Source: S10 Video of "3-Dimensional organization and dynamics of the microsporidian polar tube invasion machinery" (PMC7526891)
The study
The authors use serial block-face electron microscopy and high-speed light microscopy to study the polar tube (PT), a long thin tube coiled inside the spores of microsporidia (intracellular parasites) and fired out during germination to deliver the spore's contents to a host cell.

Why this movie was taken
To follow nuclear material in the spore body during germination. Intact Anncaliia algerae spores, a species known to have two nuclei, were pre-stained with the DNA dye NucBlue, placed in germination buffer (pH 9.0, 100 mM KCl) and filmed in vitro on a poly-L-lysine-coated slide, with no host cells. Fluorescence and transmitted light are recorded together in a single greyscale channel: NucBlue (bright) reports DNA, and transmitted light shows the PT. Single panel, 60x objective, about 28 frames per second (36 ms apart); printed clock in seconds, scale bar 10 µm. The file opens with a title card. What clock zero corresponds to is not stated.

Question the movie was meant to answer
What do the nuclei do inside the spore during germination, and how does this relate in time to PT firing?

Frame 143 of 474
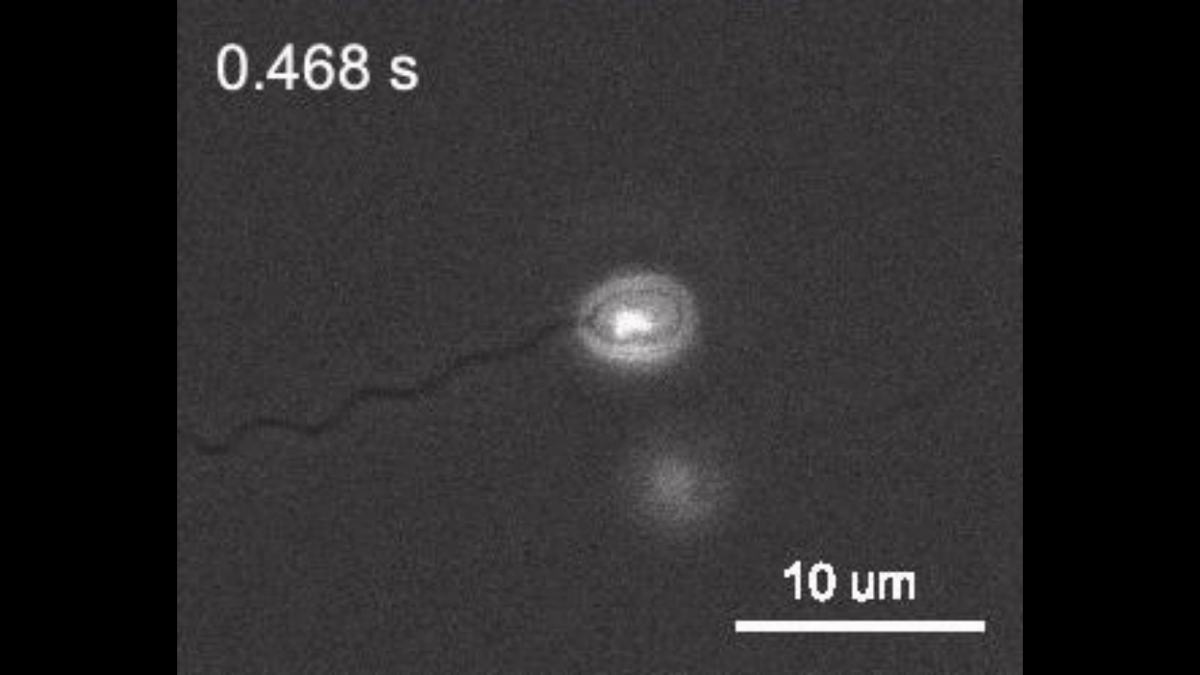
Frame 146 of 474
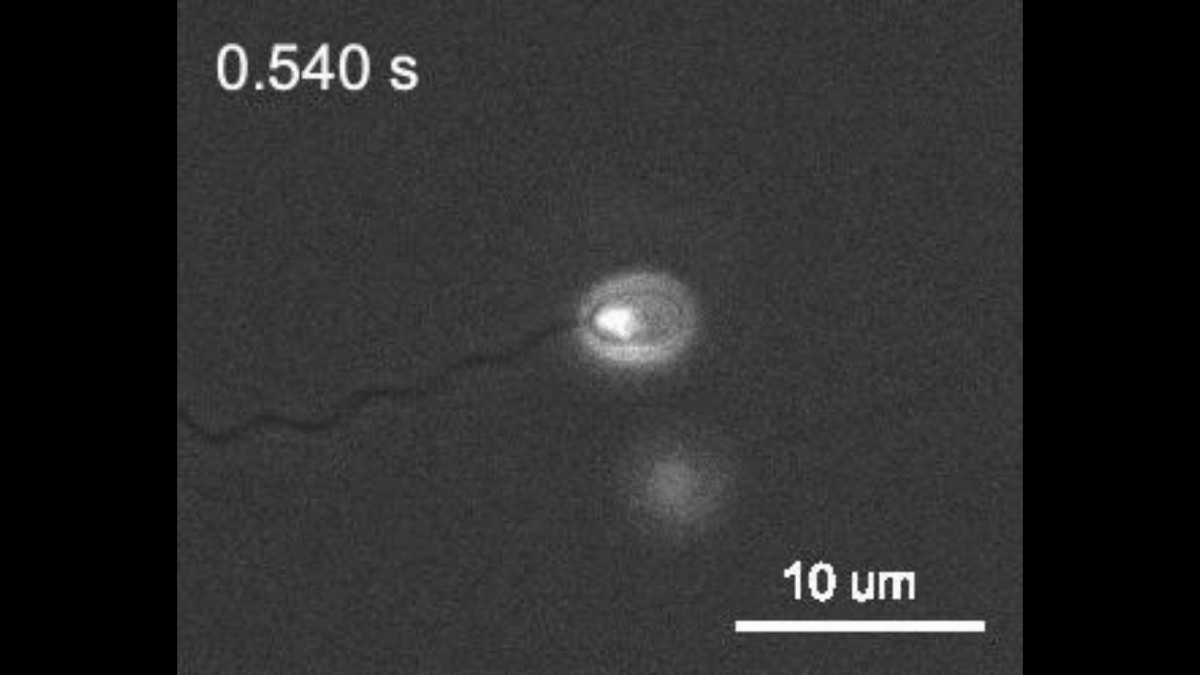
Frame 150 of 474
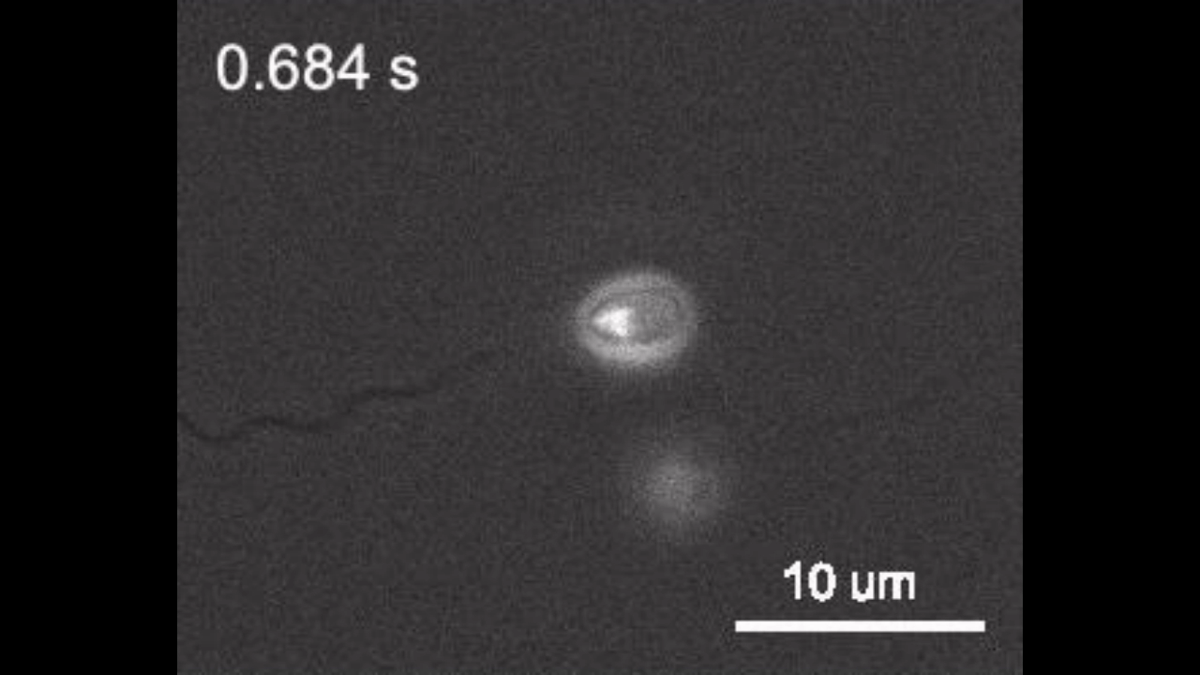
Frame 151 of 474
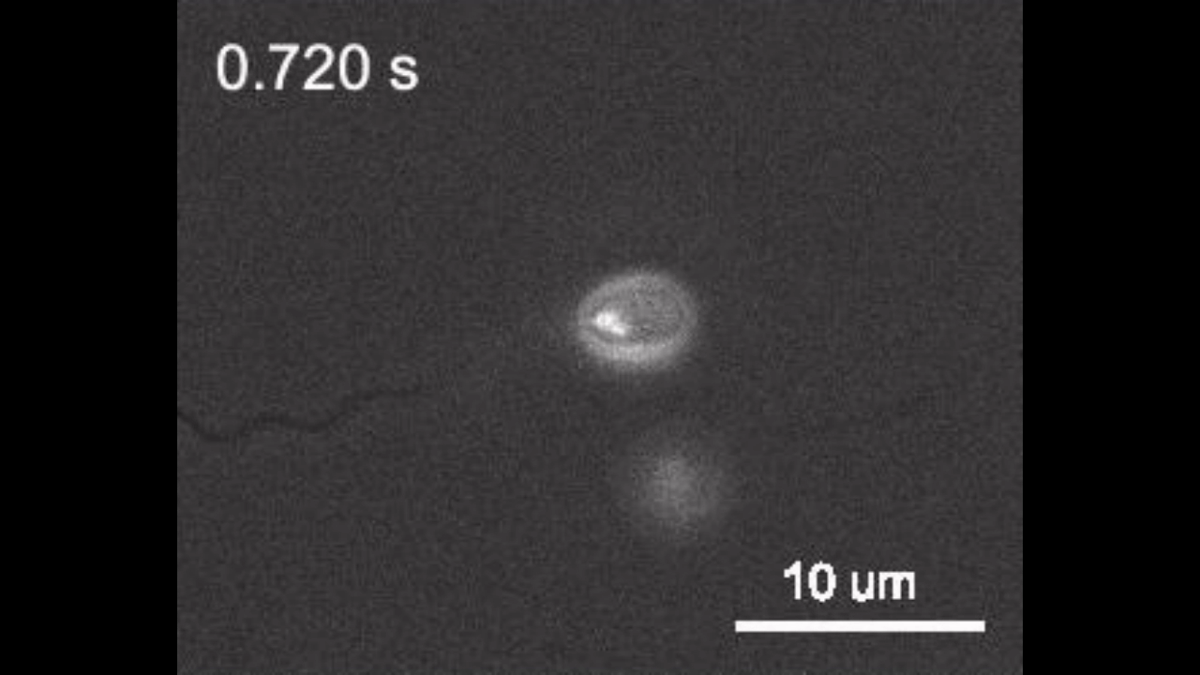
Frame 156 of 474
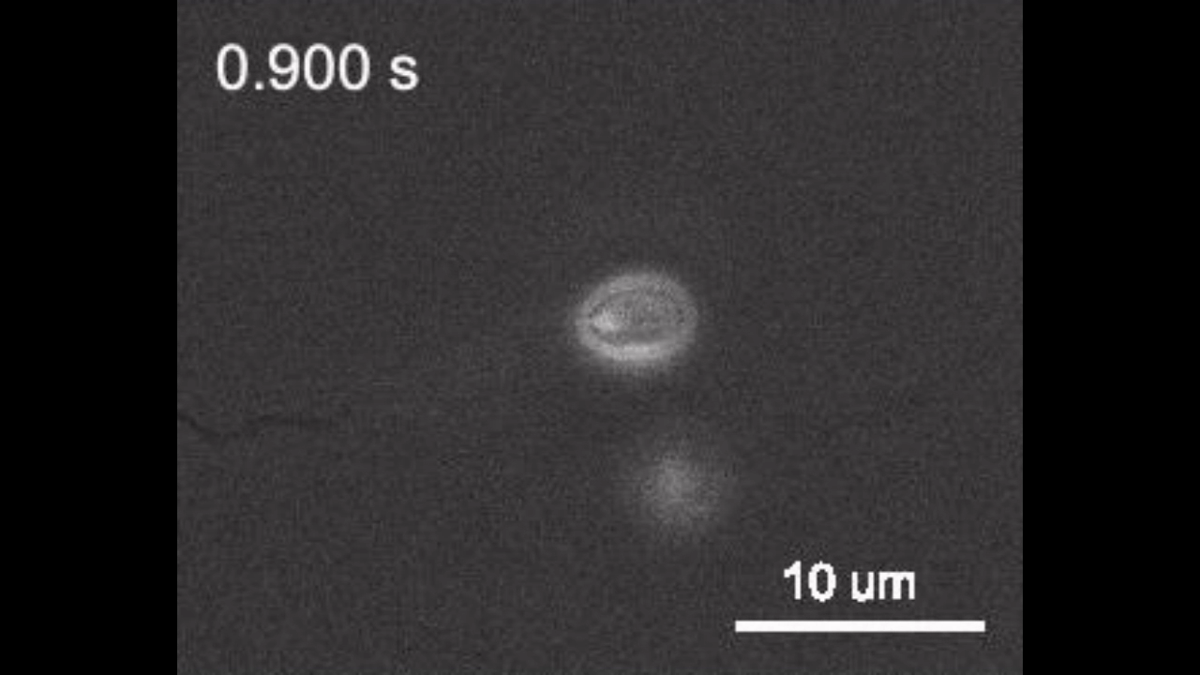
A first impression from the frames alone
DNA front is held at the exit while the mass becomes an arrowhead and drains from the rear. Seen: the NucBlue mass jumps forward by 0.540 s. Its front then stays just inside the coat while the mass sharpens (0.684 s), narrows (0.720-0.828 s) and shrinks to a trace by 1.116 s. Inference: the entrance acts as a bottleneck where nuclei are drawn into a thread over several tenths of a second, so entry may limit transit more than tube firing does. The held front and shrinking rear argue against nuclei passing whole.

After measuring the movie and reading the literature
Parasite DNA drains gradually from one firing spore
In this one spore the DNA of the paired nuclei stops at the front end, narrows and disappears over about 0.3-0.45 seconds, which fits gradual threading into the fired tube, but nothing measured shows that the entrance sets the speed.

Two tests limit this finding. The DNA lost from the spore could not be balanced by DNA in the tube, and the held arrowhead appears in only 1 of 3 spores whose interior can be seen: this one, not the two in S11a Fig.

When a microsporidian spore fires, two nuclei about 0.7 µm wide must go down a tube about 0.1 µm wide. The first reader saw the DNA stop at the spore's front, sharpen and drain, and proposed that the entrance is the slow step.

The observation is real in this spore. Between 0.504 and 0.540 s the DNA jumps about 0.4-0.5 µm forward. Its front then drifts only 0.3-0.5 µm while its rear advances about 1.2 µm, and its half-maximum area falls from 1.61 to 0.52 µm2 by 0.828 s. Signal falls from 121 at 0.648 s to 19 at 0.900 and 1 at 1.116 s. The neighbour stays constant and the coat nearly sharp, so bleaching or gross defocus is not the main cause. However, signal was already falling before and during the hold, and early frames are saturated.

Outside, the first 6.7 µm of tube brightens transiently, as escaping DNA should. Farther out there is only a slow monotonic change with no passing thread, although an injected line of the expected strength would have shown. The tube is leaving focus, so DNA in the tube is inferred here, not shown.

Gradual threading is seen directly in 3 of 3 other spores: DNA outside while its tail is still leaving, in S11 Video and two spores in S11a. It is the paper's own message; only the in-spore drainage curve and fixed front are unplotted there.

Entry-limited transit is not supported. If the mouth held the nuclei back, the thread should leap when freed. In S11 Video (one spore) the front moves about 200, 250, 270 and 300 µm/s through tail release, then slows. A thread of that length needs only about 85-125 µm/s to pass in 0.3-0.43 s, slightly below published maxima. This spore is slower than the other three, which could reflect entrance resistance, fading flow or spore variation. None is tested, since the tube tip leaves view.

Verdict: observation confirmed in one spore; gradual threading partly supported here and already published; bottleneck untested or disfavoured. Drainage curves from many unsaturated spores with the tip in view would settle it.

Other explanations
1. Entrance resistance sets the rate: about 10-15%. For: the front stops about 0.1 s before tube brightening, and this spore empties in 0.3-0.45 s against about 0.10-0.15 s in S11 Video and the S11a spores. Against: no jump at tail release (1 of 1 spore), signal already falling during the hold, no apical queue in 2 of 2 S11a spores.
2. Flow fading as tube extension ends causes the slow tail: about 35%. Mean T_EXT90 is 830 ms, about 1.0 s on this clock; not testable, tip out of view.
3. Bleaching or spore defocus as the main cause: about 5%. Neighbour flat, coat nearly sharp, front fixed while rear moves. Tilt of the DNA alone out of focus is not excluded and may explain the pre-entry loss.
4. Tube brightening mainly defocus: about 60%, given monotonic far-tube change and persistent rails. It removes most direct evidence of DNA in the tube here, not the in-spore drainage.
5. Two separate exits: about 15% as a component. One third of signal goes in one frame, but two foci persist at 0.720-0.756 s.

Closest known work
Nearest: PMC7526891 (opened, the source): same nuclei, same gradual threading and deformation (Fig 5, S11). Left as new: only a drainage curve and held front from one spore.
PMC10942582 (opened): re-uses these kymographs; two-stage transit with a pause, driven by tube extension and possibly spore buckling; no entrance kinetics in passages read.
PMC10865828 (opened, text only): fixed Nosema bombycis, deformed nuclei in tubes and one of the paired nuclei just entered; static, other species.
PMC10931468 (opened): Vairimorpha necatrix live firing and cryo-ET of cargo-filled tubes; no nuclear entry kinetics found.
PMC10381864, PMC10468886: reviews, search hits only, not opened.

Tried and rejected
Tube DNA balance against spore loss, with injected-line positive control: did not close, far tube shows no passing thread. My first report's statement that a DNA thread fills the tube in this movie is therefore withdrawn. Tip-length trace in S10: two automatic methods disagreed. First S11 scale bar (71 px) wrong, corrected to 101. S11 spore drainage: saturated. First tube montage mis-scaled, redone. Total unthresholded spore signal: body haze also changes.

